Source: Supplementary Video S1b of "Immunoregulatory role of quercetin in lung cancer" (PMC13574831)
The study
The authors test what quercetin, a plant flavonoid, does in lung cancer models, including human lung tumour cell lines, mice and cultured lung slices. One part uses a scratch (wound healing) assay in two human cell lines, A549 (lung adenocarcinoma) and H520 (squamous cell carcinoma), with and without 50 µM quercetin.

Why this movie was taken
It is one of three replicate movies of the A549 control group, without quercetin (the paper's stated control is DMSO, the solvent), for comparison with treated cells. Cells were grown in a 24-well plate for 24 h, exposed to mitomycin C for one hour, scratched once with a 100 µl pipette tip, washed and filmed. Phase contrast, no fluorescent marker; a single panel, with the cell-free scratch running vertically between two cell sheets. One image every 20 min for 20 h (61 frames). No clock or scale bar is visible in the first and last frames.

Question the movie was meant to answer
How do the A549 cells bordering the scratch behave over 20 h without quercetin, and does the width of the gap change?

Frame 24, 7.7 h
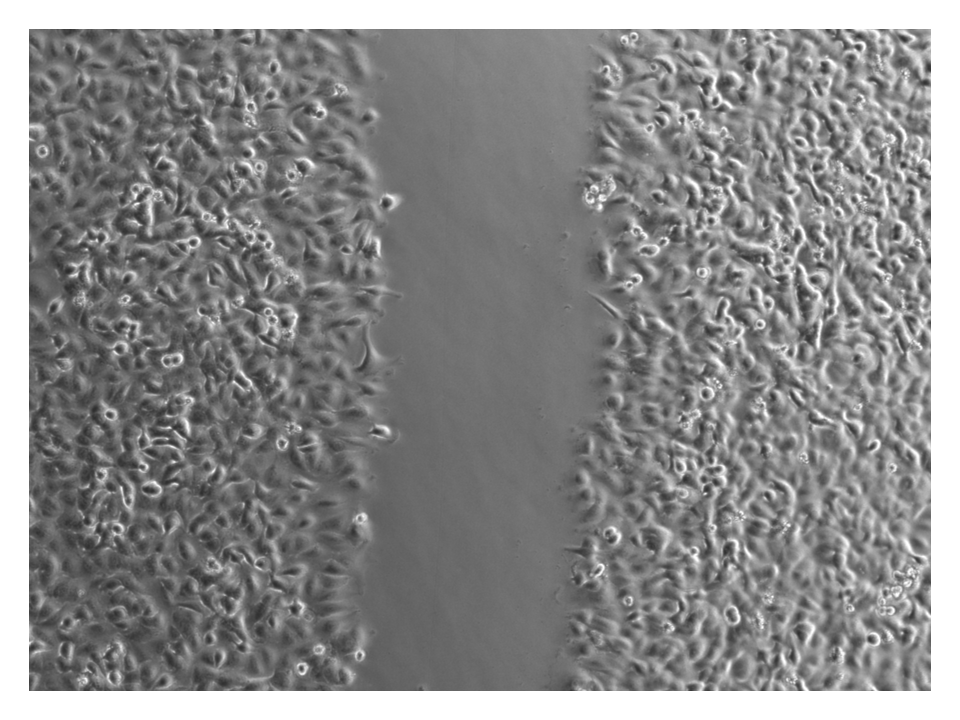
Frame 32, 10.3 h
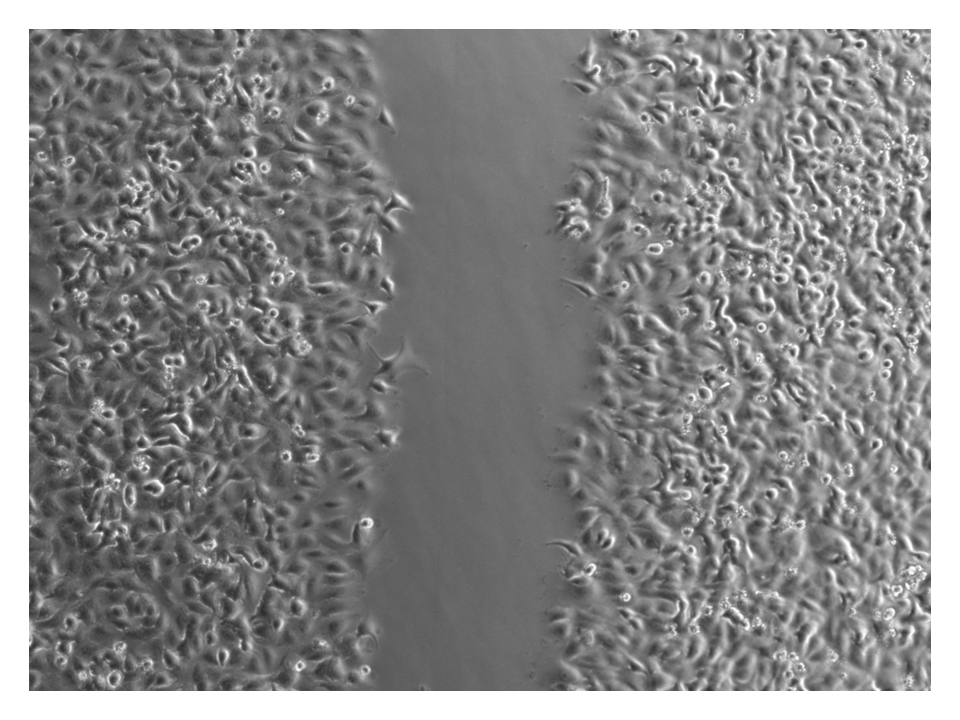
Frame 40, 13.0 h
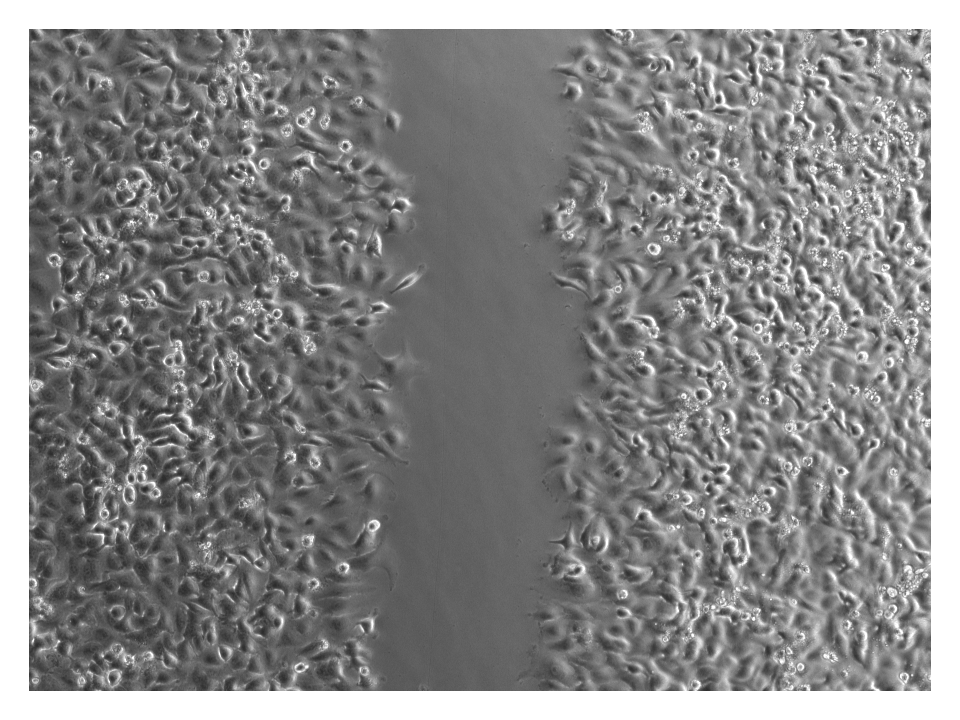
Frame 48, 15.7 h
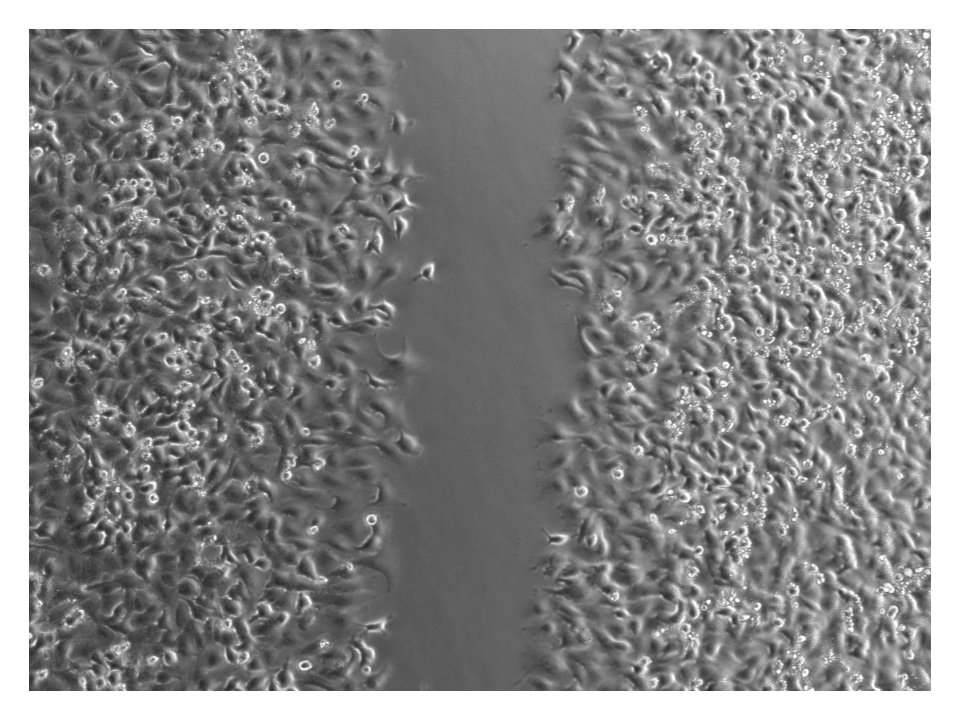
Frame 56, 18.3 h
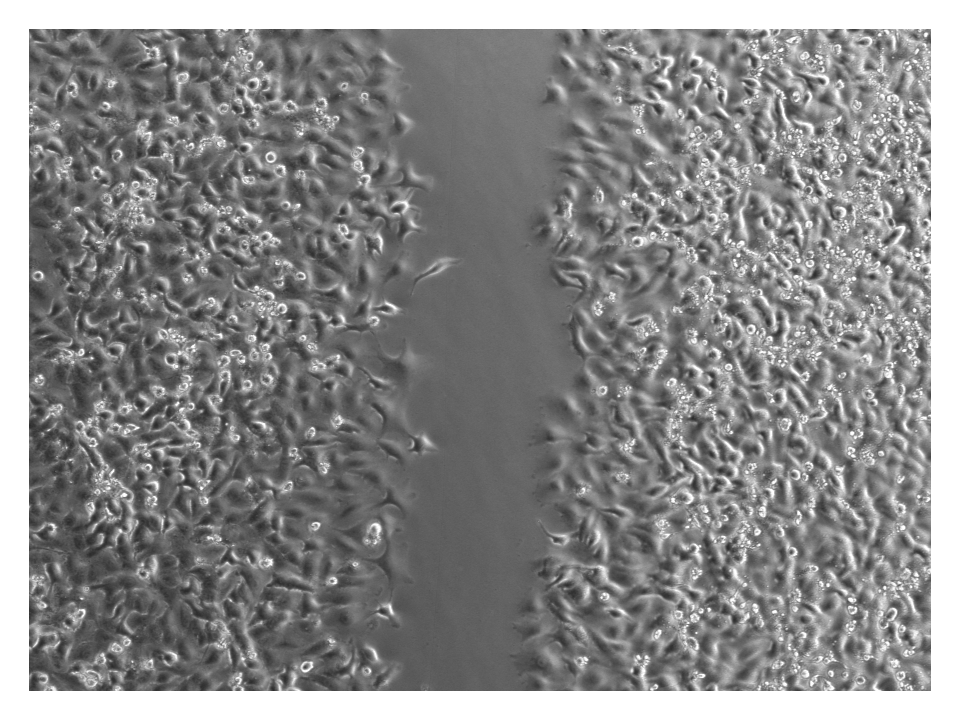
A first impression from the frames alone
Probable death builds up deep in the sheets and largely spares the migrating border band. Frames: granular, broken-up bodies multiply from about 6 h. By 17 to 20 h they are dense in the interior of both sheets, while the flat cells behind each front carry few, with some late exceptions near the edge. Established: mitomycin C reached every cell for the same hour, and density and adhesion can change how cells respond to DNA damage. Inference: spreading and a free edge may protect damaged cells, for example through integrin or YAP survival signals, or crowding may promote death. Alternatives are that granules are shed more easily from flat cells, that the border simply holds fewer cells per area, or that early local crowding differed.

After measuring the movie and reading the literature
Dying-looking cells are scarcer beside the scratch
In two wells of A549 lung cancer cells treated with mitomycin C and scratched, clusters of bright granules that look like dying cells build up over 20 hours, but in all four cell sheets the band within about 125 µm of the moving edge holds about a quarter as many granules per cell as the sheet deeper in.

In this control well the A549 sheets move into the scratch while clusters of small bright bodies appear among the cells. Close up, single cells bleb and break into granules that stay in place. This looks like apoptosis, but nothing stains death. Clustered granules fall from 229 to about 85, then reach 1928 by 20 h, mostly after 9 h.

At 20 h the band within 80 px of each front, about 125 µm by the scale bar of Supplementary Fig. S8, holds a quarter of the granules per cell found deeper: 0.25 (0.04-0.57) left and 0.24 (0.13-0.39) right. The other in-focus control, S1c, gives 0.24 and 0.26, so 4 of 4 control sheets agree. The quercetin well S2b agrees in one sheet of two; its right sheet shows little deficit beyond the outermost 25 px and at earlier frames ran the other way. S1a and S3a are out of focus.

Ordinary causes explain only part. Pasted clusters are found about equally at all depths, though only half are recovered. Border cells are sparser, but by less than the granules are. If debris never moves and border ground was simply occupied for less time, the ratio rises only to 0.30-0.36. Of 81 new, lasting clusters in the two control wells, 9 arose in the border; per debris-free cell the ratio is 0.24 (0.09-0.46). Against this, before that correction, added afterwards, three of four sheets were inconclusive. Fast loss of dead cells from the flat border is not excluded.

The uneven load is therefore real in these two wells; a lower death rate at the edge is likely but rests on few events. Its cause is untested. Deep cells barely move while outer cells advance, so spreading, lower density and a free edge change together. Interior events did not favour denser spots, mild evidence against simple crowding, but numbers are small and density matching failed for lack of events. Every well had mitomycin C and a scratch, so neither can be named as the cause.

The paper measures gap area and counts death in separate cultures; the passages and figure seen do not mention the pattern. The image of main Fig. 5 was not available. Crowding-driven epithelial loss is known, so this is a new case of a known kind. The deciding experiment is a caspase reporter with a nuclear label, with and without mitomycin C, in scratched, barrier-gap and unscratched wells matched for density.

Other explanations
1) Fewer cells per area at the edge: real but small (S1b frame 61, 25-75 px about 17-22 cell bodies per 10,000 px, interior 24-28); per-cell load is still 0.24-0.26. As whole cause about 5%.
2) Debris left behind, or border ground occupied too briefly: explains part (0.24-0.26 becomes 0.30-0.36), not all; the S1b left and S1c left upper limits are 0.85 and 0.71. About 10%.
3) Dead cells lost or cleared faster from the flat moving border: clusters lasting under 3 frames are not counted, so this is not excluded. About 15%.
4) Detector, focus, illumination: recovery even with depth. About 5%, since cell-body counting was not checked against nuclei.
5) Crowding rather than free-edge protection as the cause of the difference: interior events did not sit in denser spots (10.3 v 10.8 neighbours in S1b, n=29; 10.5 v 10.3 in S1c, n=15), mild evidence against local crowding; at matched density the border had 0-2 events per bin, so undecided.
6) The scratch removed or selected weak rim cells at 0 h: untestable here.

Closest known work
Nearest opened: PMC12571905 (passages): in MDCKII epithelium crowding triggers extrusion and later death of live cells, in crowded regions and selecting low-energy cells. Same: denser epithelium loses more cells than uncrowded epithelium. Differs: mostly whole-cell live extrusion, no scratch, no mitomycin C, no death map against distance from an edge in the passages read. What is left as new: a per-cell granule and event map against distance from a scratch edge in mitomycin-treated A549 cells. Not opened, search openings only: PMC11378474 (crowding and extrusion during migration, review); PMC11308913, PMC8548211 (ERK waves); PMC7591531 (metabolic gradient behind a front); PMC7310836 (mitomycin C senescence in fibroblasts with a scratch assay). Ten title-and-abstract searches found no such map, which is weak evidence of absence.

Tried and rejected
A first blob detector picked up halos and image borders and was replaced. A first birth analysis returned nothing and was redone. Uncorrected birth rates were inconclusive in 3 of 4 sheets; the debris-free correction was added after seeing that. Density matching was underpowered. Window tracking near the edge may be held back by static debris and is only a bound. The S2b gap mask failed at the first threshold; with a higher one it still misses the top of the gap in the overlay, another reason to treat S2b as partial.

